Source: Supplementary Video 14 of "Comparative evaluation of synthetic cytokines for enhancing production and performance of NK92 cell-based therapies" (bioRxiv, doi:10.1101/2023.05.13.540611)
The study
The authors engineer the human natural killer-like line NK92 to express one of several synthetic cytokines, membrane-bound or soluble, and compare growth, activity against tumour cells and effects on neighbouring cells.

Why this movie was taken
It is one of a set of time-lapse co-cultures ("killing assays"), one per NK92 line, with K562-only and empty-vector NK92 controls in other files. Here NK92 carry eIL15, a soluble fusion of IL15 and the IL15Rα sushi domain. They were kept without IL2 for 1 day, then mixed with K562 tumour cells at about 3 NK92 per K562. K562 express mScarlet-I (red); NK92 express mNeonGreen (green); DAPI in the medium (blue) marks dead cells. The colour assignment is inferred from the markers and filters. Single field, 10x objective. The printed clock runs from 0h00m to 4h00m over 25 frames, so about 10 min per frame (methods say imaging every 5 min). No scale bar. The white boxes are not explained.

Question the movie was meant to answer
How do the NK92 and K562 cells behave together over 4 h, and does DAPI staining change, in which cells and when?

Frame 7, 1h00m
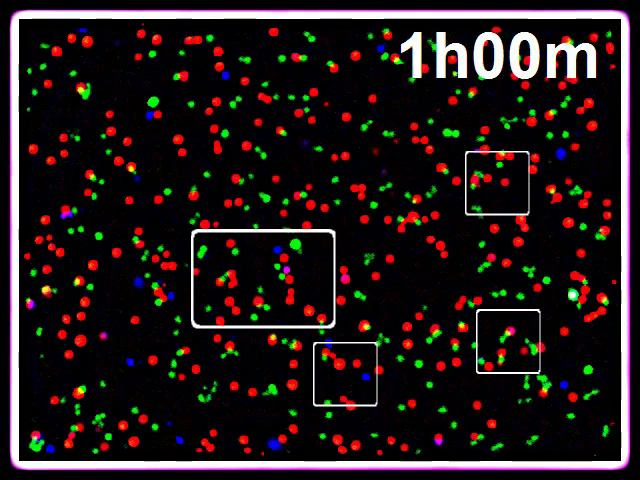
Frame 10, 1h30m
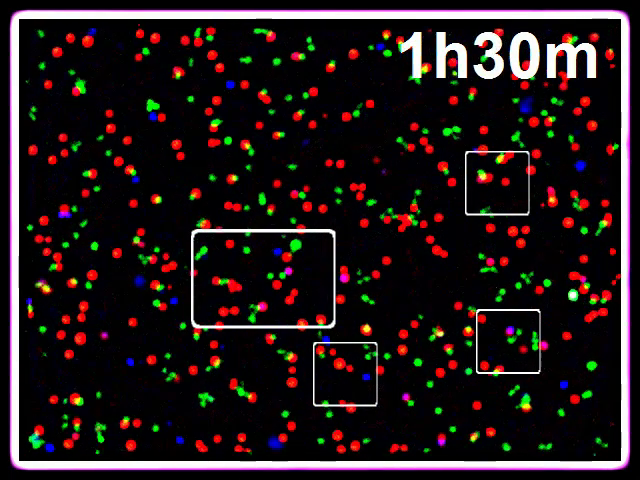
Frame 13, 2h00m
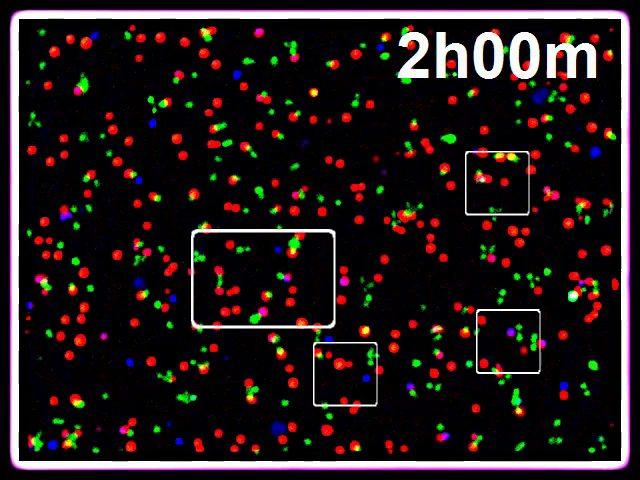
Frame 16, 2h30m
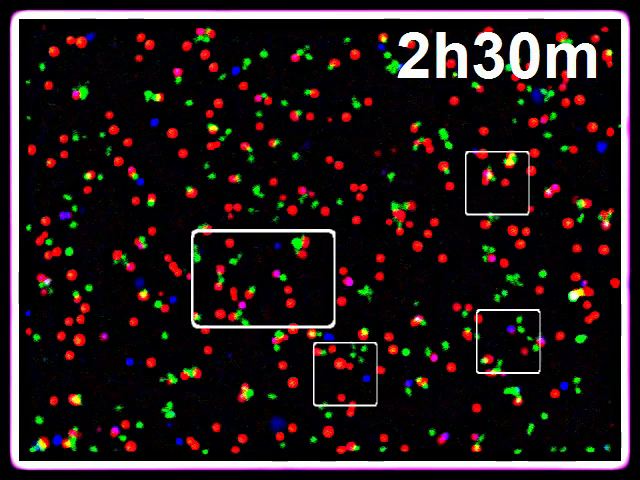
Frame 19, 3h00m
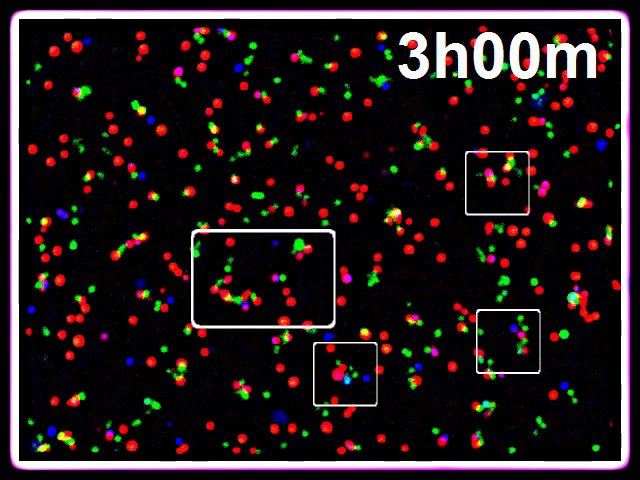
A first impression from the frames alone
Neighbouring K562 corpses permeabilised at similar times lose mScarlet-I at very different rates. Frames: the K562 inside the lower-right box turns DAPI-positive at 1h00m, fades in mScarlet-I from about 1h20m and is nearly DAPI-only later. The K562 at the box's right edge, positive at about the same time, still carries both signals near 4 h. The pair beside the upper-right box also keeps mScarlet-I for two hours or more, and the corpse between the right-hand boxes for about three. These corpses share medium and illumination, so bleaching alone cannot explain the split. Known: DAPI is much smaller than a fluorescent protein, so a small or resealed lesion can admit DAPI while retaining protein. Inference: NK92 may kill by at least two routes (gross lysis versus apoptosis with limited late permeability), or deliver very different perforin doses. Practical effect: counting cells with both mScarlet-I and DAPI undercounts the fast-leaking class.

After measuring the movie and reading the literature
Dying tumour cells spill their protein unequally
In two movies of tumour cells mixed with natural killer-like cells, about half of the tumour cells that filled abruptly with a death dye lost their red protein within 70 minutes (15 of 26), whereas only 1 of 23 that filled slowly did.

When a natural killer cell damages a tumour cell, small molecules can leak in and proteins can leak out. Here DAPI reports the first and loss of mScarlet-I the second. What would settle the cause (raw unclipped traces, caspase and annexin V reporters, perforin loss) cannot be run on these files, so only the pattern is established.

The pattern the first reader saw is there. The K562 inside the lower-right box filled with DAPI within 20-30 min, fell below half-scale red 70 min after onset and was blue by 4 h. The cell at the box edge filled about 10 min later and more gradually, stayed near full red for the 90 min it was tracked and was magenta by eye to the end. The pair beside the upper-right box and the cell between the boxes also kept red. Across the field, of 18 usable events, 3 lost red early, one at 170 min, and 14 were scored as retained, at least two of them dimming late.

Speed of DAPI entry goes with the outcome. With at least 70 min of follow-up or an earlier loss, abrupt risers lost red by 70 min in 3 of 4 cases here and 12 of 22 in the eIL12 movie; slow risers in 0 of 10 and 1 of 13. The link survives stratifying by movie and cell area. Graded membrane damage is the simplest reading: large lesions pass dye and protein, small or slowly growing ones mainly dye.

Several results cut against going further. Eleven of 26 abrupt risers kept red past 70 min. The backbone movie gave only 2 losses in 29, both in slow risers; in the eIL12 movie the steepest DAPI jump did not separate groups; and losers were smaller beforehand, as clipping might produce. Loss times are spread out and do not prove two classes, still less two killing routes. Slow DAPI gain also need not be killing: in the backbone movie 75 of 171 isolated K562 were above threshold at 4 h although Fig. 5F counts stayed flat. In the eIL15 movie this matters less, 20 of 71 near NK92 against 1 of 66 isolated, but some retainers may be injured, not dead.

The parts of the paper examined neither report nor plot this. The kind is known: apoptotic K562 under NK attack can hold calcein for 4 h, and strongly dye-positive cells lose dextran. What is left as new is the per-cell link in two movies. On counting, double-positive counts miss fast leakers, and red-only counts may include retainers (inference).

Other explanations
1. Clipped display: brighter or larger cells stay saturated longer while leaking equally. About 20% as the main cause. For: red is near 240-255 in almost every live cell, and pooled losers were smaller before death (46 against 60 px, p = 0.005). Against: the box and edge cells match (72, 68 px); the link survives area stratification (p = 0.0006); red area of retainers is 0.89 of the earlier value in V14 and 1.06 in V11. Area is only a stand-in for brightness, so this is not excluded.
2. Slow DAPI gain is not NK killing, but dye uptake by live or stressed K562. About 80% likely for most V8 events: median DAPI of isolated red K562 climbs 18 -> 112, and 75/171 exceed 120 at 4 h, while Fig. 5F backbone counts stay flat. About 15% as the main account of V14 retainers: 1/66 isolated K562 exceed 120 against 20/71 near NK92, and 93% of 14 slow events had contact. Some V14 retainers may be injured, not dead. K562 alone did not do it (0/145), but display gain may differ by movie.
3. A live red K562 over the corpse: under 10%; not so by eye for the edge cell and pair, possible in crowded clusters.
4. Bleaching: under 3%; live and dead neighbours stay saturated.
5. Tracking swaps: losses at onset were removed and strips inspected, but some later one-frame V11 drops may be swaps.

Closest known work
Nearest: PMC4619620 (opened by passages). Four-hour live imaging of NK cells on tumour targets: necrotic lysis can empty calcein, while some K562 dying apoptotically retain calcein for 4 h. Same target line and same retained/released split; differs in a small dye instead of a fluorescent protein, and no DAPI-aligned kinetics.
PMC8720079 (opened by passages): anti-Fas L929; SYTOX Blue-high cells had practically all lost 10 kDa dextran, almost no SYTOX-negative cells had, and one population was mixed (probably SYTOX-low; the passage is cut). Same relation of dye signal to macromolecule loss; flow, no NK cells, no single-cell time traces.
PMC8323222 (opened by passages): primary NK cells kill epithelial targets by necrotic or apoptotic modes; FRET reporter abruptly lost in the necrotic mode.
PMC6092488 (opened by passages): NK92-C1 on HeLa, granzyme B and caspase-8 routes in single cells; no protein-leak split found.
PMC3171411 (abstract opening only): perforin pores not seen by propidium iodide uptake.
Left as new: the per-cell link between speed of DAPI entry and early mScarlet-I loss in K562 with NK92, in 2 movies.

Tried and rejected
First tracking counted white box lines as cells; they were masked in later passes. V8 could not test the link: only 2 losses, both slow risers, and rise time does not separate groups (p = 0.6). Decay time after desaturation (200 -> 80) was 0-80 min with no clear two groups. NK92 contact could not be scored fairly in V11 (dim green). V14 against V11 red-loss fraction not significant (p = 0.22). Swollen DAPI area in fast losers found in V11 only. Two classes not claimed. Searches for single-cell protein loss after dye entry under NK attack found no direct match.

